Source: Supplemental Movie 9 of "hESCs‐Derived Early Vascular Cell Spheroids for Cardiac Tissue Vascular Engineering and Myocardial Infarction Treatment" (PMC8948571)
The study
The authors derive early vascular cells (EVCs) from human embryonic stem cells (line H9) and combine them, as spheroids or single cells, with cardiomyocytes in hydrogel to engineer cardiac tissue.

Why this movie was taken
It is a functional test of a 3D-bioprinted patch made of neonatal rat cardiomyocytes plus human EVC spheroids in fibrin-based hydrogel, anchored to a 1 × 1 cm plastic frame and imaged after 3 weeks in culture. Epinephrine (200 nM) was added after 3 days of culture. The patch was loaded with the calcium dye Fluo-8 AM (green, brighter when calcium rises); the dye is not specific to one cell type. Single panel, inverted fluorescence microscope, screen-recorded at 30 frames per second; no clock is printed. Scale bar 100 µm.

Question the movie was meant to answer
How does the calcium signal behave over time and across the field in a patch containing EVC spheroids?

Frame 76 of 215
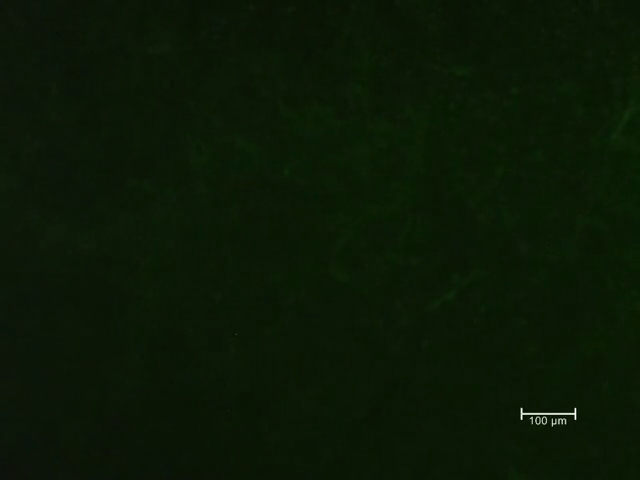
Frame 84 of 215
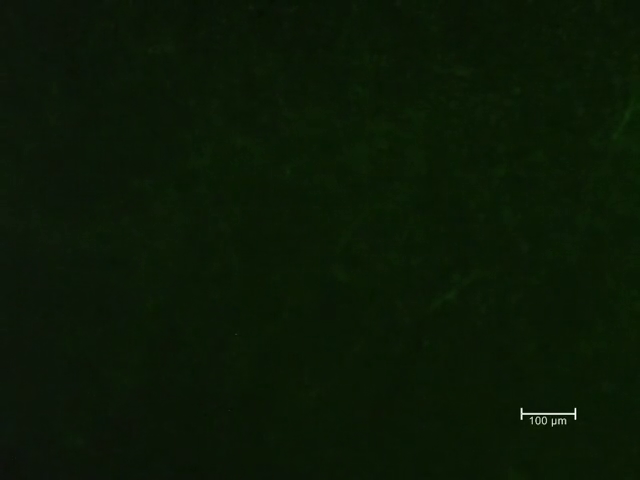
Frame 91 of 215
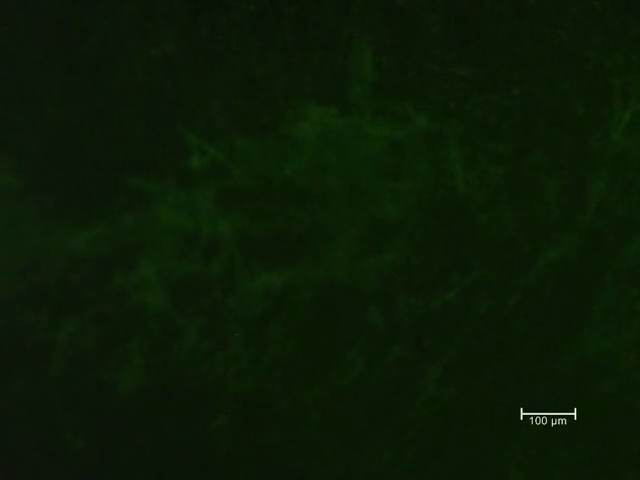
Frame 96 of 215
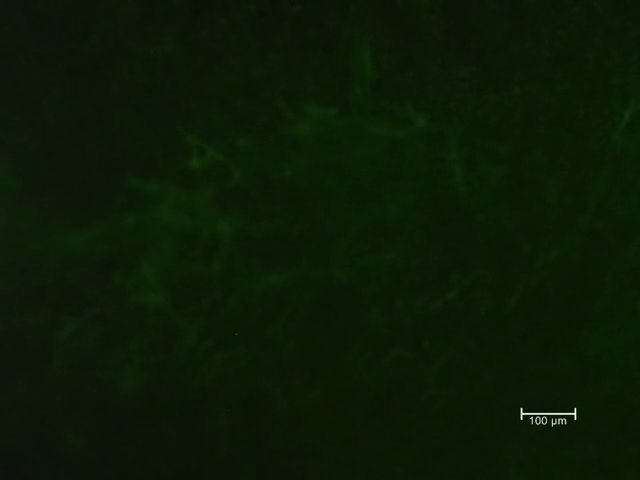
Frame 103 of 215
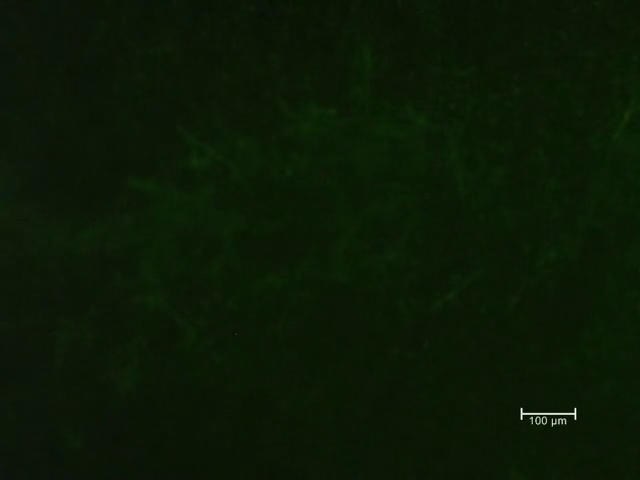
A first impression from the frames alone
The late-diastolic slide keeps a nearly fixed delay from the previous local beat, as if out-of-view muscle fires phase-shifted in the same cycle. Seen in frames: the tissue slides about 5 µm with no local calcium rise, peaking near frames 79, 125 and 178. The local upstrokes start near 38, 85, 136 and 187. The slide therefore follows the previous upstroke by about 41, 40 and 42 frames (near 1.4 s if playback is real time), but precedes the next by about 6, 11 and 9 frames. The earlier notes recorded a late phase, not this tighter link to the previous beat. Established knowledge: a twitch lags its calcium transient, and cardiac tissue can conduct with long delays or hold separate regions at a shared rate. Inference: remote muscle may be driven by this network after a long delay, or may beat at a similar rate out of phase. Stretch from the slide could even help trigger the next beat, but the first beat had no recorded slide before it, which weakens that idea. Three cycles are few, and a perfusion or stage disturbance could mimic the movement.

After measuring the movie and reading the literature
Heart patch shifts while its calcium is quiet
A lab-grown heart patch shifts sideways by a few micrometres with no calcium flash in view, probably because unseen muscle beats out of step, but the shift does not keep a fixed delay after the previous beat: only 3 of 10 shifts in two movies fit that rule.

The stated rule fails its count: only 3 of 10 slides in two calcium movies fall 38-43 frames after the previous upstroke, 3 of 6 in Movie 9 and 0 of 4 in Movie 8. What would show the cause (whole-patch calcium, a fixed mark, blocked contraction) cannot be run on these files.

The movement itself is real. A heart patch should be pulled about when its muscle shows calcium. In Movie 9 resting-bright landmarks also slide leftward by about 4-6 µm at frames 78, 125 and 177, when the visible network is dark. After motion correction no block brightens at all three slides, although the same measure sees each beat clearly.

The reader chose the three slides that fit. Two others, at 52 and 203, come only 14 and 16 frames after upstrokes one and four, while beats two and three have no movement at that phase (0.02, 0.06 px). So slide and visible beat are dissociated. A further slide seems to be under way when the file opens, but those frames are too compressed to count.

The CM-only Movie 8 is the sharper test because its beats are irregular. Slides near 38, 94, 125 and 168 follow the previous upstroke by 35, 49, 19 and 62 frames. Spheroids are not needed.

The best explanation is contracting muscle outside the view or focal plane, not 1:1 with the visible network, about 55%. Field gradients in all four Movie 8 slides favour tissue deformation. Against this, none of the three late Movie 9 slides shows measurable strain, and the tissue drifts throughout, so a bulk disturbance keeps about 25%. In Movie 8 one block of 40 brightens slightly at all three pre-beat slides (at least 0.157 grey level), so its silence is not complete.

Slides may lead the next beat instead: 6 of 7 upstrokes have one 7-12 frames earlier. But only 6 of 10 slides are followed so soon, and the shift-test p runs from 0.0025 to 0.16 as the window widens; Movie 9 alone never falls below 0.07. Triggering by stretch is untested. Alternate firing on a 25-frame rhythm is speculation from one file.

Times in seconds are uncertain because updates are stepped and Fig. 3G's bar implies about 24 frames per second.

The paper reports synchronous calcium and beat frequency; its text, Fig. 3 and Fig. S3 show no motion between beats. The nearest result opened is 1:n synchronization of joined heart fragments, PMC7552607. What remains new is modest: a calcium-quiet field displaced between its own beats in this patch.

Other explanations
R1. Stage, table or fluid movement, about 25%. For: near-rigid Movie 9 slides, continuous drift, no fixed mark. Against: spatial gradients in 4 of 4 Movie 8 slides; dissociation is also what disturbance would give, so it does not help either side.
R2. Slide tied to the NEXT local beat (remote muscle leads, or its pull triggers). Count: 6 of 7 upstrokes have a slide peak 7-12 frames earlier, but only 6 of 10 slides are followed so soon. The evidence is weak: the joint circular-shift p is 0.0025 for a window chosen after seeing the data (5-14 frames), 0.019 for 1-15, 0.063 for 1-20 and 0.16 for 1-25; Movie 9 alone never falls below 0.07. Beat 1 of Movie 9 has no slide just before it. True lead relation about 25%; stretch trigger about 7%.
R3. Late relaxation of the visible network, about 7%. Against: a fresh excursion after a flat rest.
R4. Focus, compression or dropped-frame artefact for the three main slides, about 4%: landmarks stay matched (NCC mostly 0.6-0.9). It is a serious rival only for the opening slide.
R5. Long conduction delay from the visible network, about 8%. Against: 35, 49, 62 frames in Movie 8, and slides at 14-19 frames.
R2 and R5 are sub-cases of remote muscle, so figures overlap.

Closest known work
NEAREST: PMC7552607 (opened, passages): attached chick heart fragments show 1:n synchronization, double pacemaker beats and timing delays, read from 30 Hz motion. Same: two joined regions beating non-1:1. Differs: both fragments in view, chick, not a bioprinted patch, no calcium-silent displacement. Left as new: only that a calcium-quiet field in this published patch is displaced between its own beats, in two movies.
PMC8313529 (opened, passages): two cardiac spheroids linked only mechanically synchronize intermittently under compression; no calcium.
PMC9541716 (opened, passages): stretch transiently raises beat rate in murine cultures; bears only on the trigger idea.
PMC7511828 (opened, passages): motion vectors in hiPSC-CM sheets, one region suggested to be passively stretched, within a single beat.
PMC4452796 (opened, passages): substrate and number of spontaneously active regions in neonatal rat monolayers.
PMC5754453 (not opened; abstract opening): motion and calcium from one fluorescent video.
Searches found no report of this movement in a bioprinted patch; they cover openly licensed titles and abstracts only.

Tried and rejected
Fixed delay from the previous beat: rejected, 3 of 10 slides. Lead to the next beat: significant only with narrow windows, so demoted from finding to possibility. Opening slide: first counted as evidence, now withdrawn because of compression blocks. Movie 9 strain: non-zero in the first fit for some slides, zero within bootstrap intervals for the late slides. Early trackers hit their search limits and were redone. Common 25-frame clock: looks good in Movie 9, fails in Movie 8. A check printed no output and was rerun lighter as a check. Bright-field tracking was coarse and Movie 7 has early brightness jumps.

